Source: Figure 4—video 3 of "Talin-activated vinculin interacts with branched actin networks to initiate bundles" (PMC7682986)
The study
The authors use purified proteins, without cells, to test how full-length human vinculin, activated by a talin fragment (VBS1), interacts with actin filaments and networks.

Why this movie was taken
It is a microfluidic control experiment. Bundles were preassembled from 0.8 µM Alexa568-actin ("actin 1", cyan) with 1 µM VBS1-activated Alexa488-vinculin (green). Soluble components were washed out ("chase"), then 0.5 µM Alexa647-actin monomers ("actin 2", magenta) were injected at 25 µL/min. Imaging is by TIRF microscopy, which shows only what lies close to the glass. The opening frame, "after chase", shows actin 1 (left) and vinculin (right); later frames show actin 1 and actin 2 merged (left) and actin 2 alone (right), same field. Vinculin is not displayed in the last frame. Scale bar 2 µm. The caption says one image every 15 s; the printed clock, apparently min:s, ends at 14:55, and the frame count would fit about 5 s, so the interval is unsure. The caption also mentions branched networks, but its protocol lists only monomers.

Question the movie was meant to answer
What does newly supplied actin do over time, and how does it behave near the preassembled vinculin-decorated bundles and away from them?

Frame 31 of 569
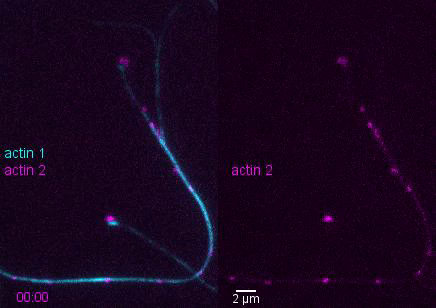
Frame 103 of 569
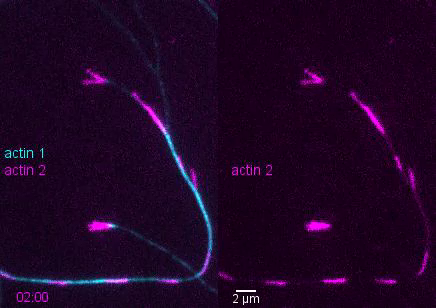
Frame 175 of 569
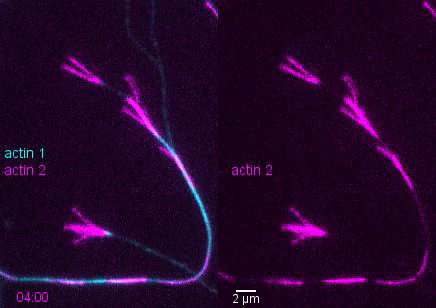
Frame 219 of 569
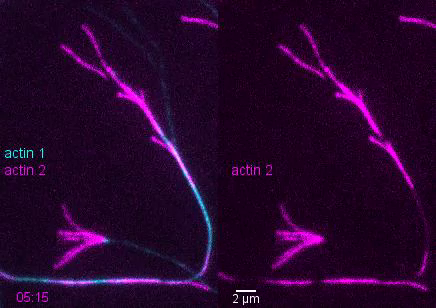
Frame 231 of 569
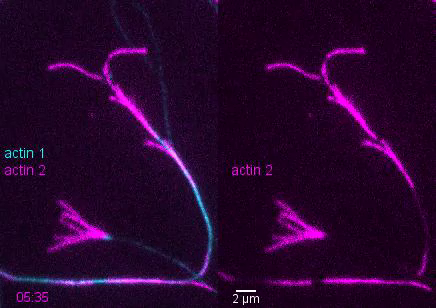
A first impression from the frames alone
The fan's root moves toward the old bundle, with a late step as filaments are captured. Seen, estimated by eye on the contact sheets: the actin 1 tip carrying the fan shifts toward the lower arm by very roughly 1.5-2 µm by about 05:15, stays nearly level to about 09:00, then moves roughly another 0.5-1 µm between about 09:15 and 10:00. It then stays there, and the strand behind it looks arched. The late step falls when the second filament zips on and others join. Inference: side-to-side zipping could act as a small motor-free winch, adhesion energy pulling the strand down and bending it. The early shift came before any lasting bridge, so it needs another cause, such as drag on the growing fan, gradual zipping from the crossing point, or stage or flow drift.

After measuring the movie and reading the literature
Captured filaments accompany a strand tip's drop
In one movie, the end of a free actin strand dropped about 0.8 µm toward a vinculin-coated bundle just as a second of its newly grown filaments stuck there, but it ended where it had lain before the new actin came in, so a pull by zipping is not shown.

Newly supplied actin grows as a fan from the free tip of an older strand that crosses the bundle. The first reader saw the tip approach the bundle's lower arm, with a late step as filaments were captured. Tracking in all 180 images confirms the motion: two steps, -1.15 µm centred on 3.0 min and -0.82 µm centred on 9.5 min, with level stretches between and after. The arm stays within 0.2 µm, so stage drift is excluded.

The cause of the late step is untested. No bridge was cut and flow was never stopped. This is one strand, and a step went with only 1 of 2 lasting captures and 0 of 2 clear brief contacts. The nearest uncaptured structure, the main bundle, also moved 0.4-0.8 µm during the step, though to the other side.

The early step needs no capture, since nothing bridged the gap then. Before injection the strand already lay 3.55 µm from the arm and was already arched; just after injection it stood about 5.6 µm away. Settling of a soft strand under changing flow is likely but inferred. The picture is not clean: the upper strand swung down and then partly back, and the main bundle never regained its earlier shape.

For the late step, timing favours capture. In the 09:20 image a second filament lies down, the first bridge shifts 0.7-0.8 µm toward the root, and the root begins to fall, all within 5 s. The root then stays down, even when the bundle swings back. Earlier bundle motion of about 0.5 µm went with only 0.2 µm of root motion. The first bridge went with lower jitter but no pull; jitter had also dropped earlier without a bridge.

The 'winch' claim goes too far. The final strand shape equals the pre-injection one at 4 of 4 points within 0.15 µm. Zipping may have helped the strand settle back and held it there; bending it by adhesion energy is not shown.

The paper labels this sequence 'drift', 'catch' and 'catch & reorganize' and reports fast zippering able to break filaments; its fig3-video3 shows a loop narrowed by zipping. The root's motion is not reported in what was read. Motor-free pulling is measured for anillin, and zipping against tension for axons. What is left as new is a small measurement on a described process. Repeated captures with flow off, or cutting a bridge, would decide.

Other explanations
A. Shared flow or mechanical disturbance near 09:15, capture being a consequence (about 0.35). For: main-bundle motion at that time; fan tilt falls about 9 degrees, though capture alone would do this. Against: bundle swing of 0.5 µm from about 6 to 9 min went with only 0.2 µm of gap change, and the swing back after 10.3 min with none to speak of, so a step went with 1 of 3 such bundle swings; the first bridge's shift is local.
B. Thermal fluctuation rectified by capture (compatible with the best explanation). For: free-root SD 0.27 µm; jitter 0.18 to 0.08 µm after the first bridge. Against: jitter had already fallen from 0.25 to about 0.15 µm with no bridge, so the drop is not unique to tethering; the step is about 8 plateau SDs.
C. Stage drift, crop or display artefact (<0.03): gap is measured within each image.
D. The strand zipping from its crossing point (about 0.15 for the early step). For: the strand near the crossing lowers, y at x=180 from 260 to 264. Against: no clear junction advance seen; the junction was not tracked.
E. Motion out of the TIRF plane: projected arc 77 to 80 px argues for in-plane rotation; height not measured.

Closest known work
Nearest: PMC7682986 (source, opened in parts): same field; capture, fast zippering and zippering-induced breakage reported. Left as new: only the measured root displacement, its timing and the match to the pre-injection shape. PMC8319318 (anillin, opened, keyword passages): a non-motor crosslinker slides filaments to raise overlap, with tens of pN measured; differs in protein, in sliding rather than side-on capture, and in having force data. PMC5478281 (axon zippering, opened, keyword passages): adhesion against tension decides zipper position; same mechanics, much larger structures. PMC7384861 (talin-vinculin-actin reconstitution): only the abstract opening seen in search, not opened.

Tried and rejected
Reading the net 2.2 µm approach as a pull: rejected, the final gap (3.40 µm) is near the pre-injection gap (3.55 µm). Reading the arch as made by capture: rejected, it is in frame 1. Tracking the first bridge's foot close to the arm failed (lower rows of), so its free length is not claimed; only its shift about 1.8 µm above the arm is used. The upper tip track is noisy and only a coarse control; it was not followed through the late step because new filaments cover it. Gap versus bundle position within plateaus: -0.30, 0.11, 0.38, -0.11, no consistent link. The pre-injection comparison rests on one image.

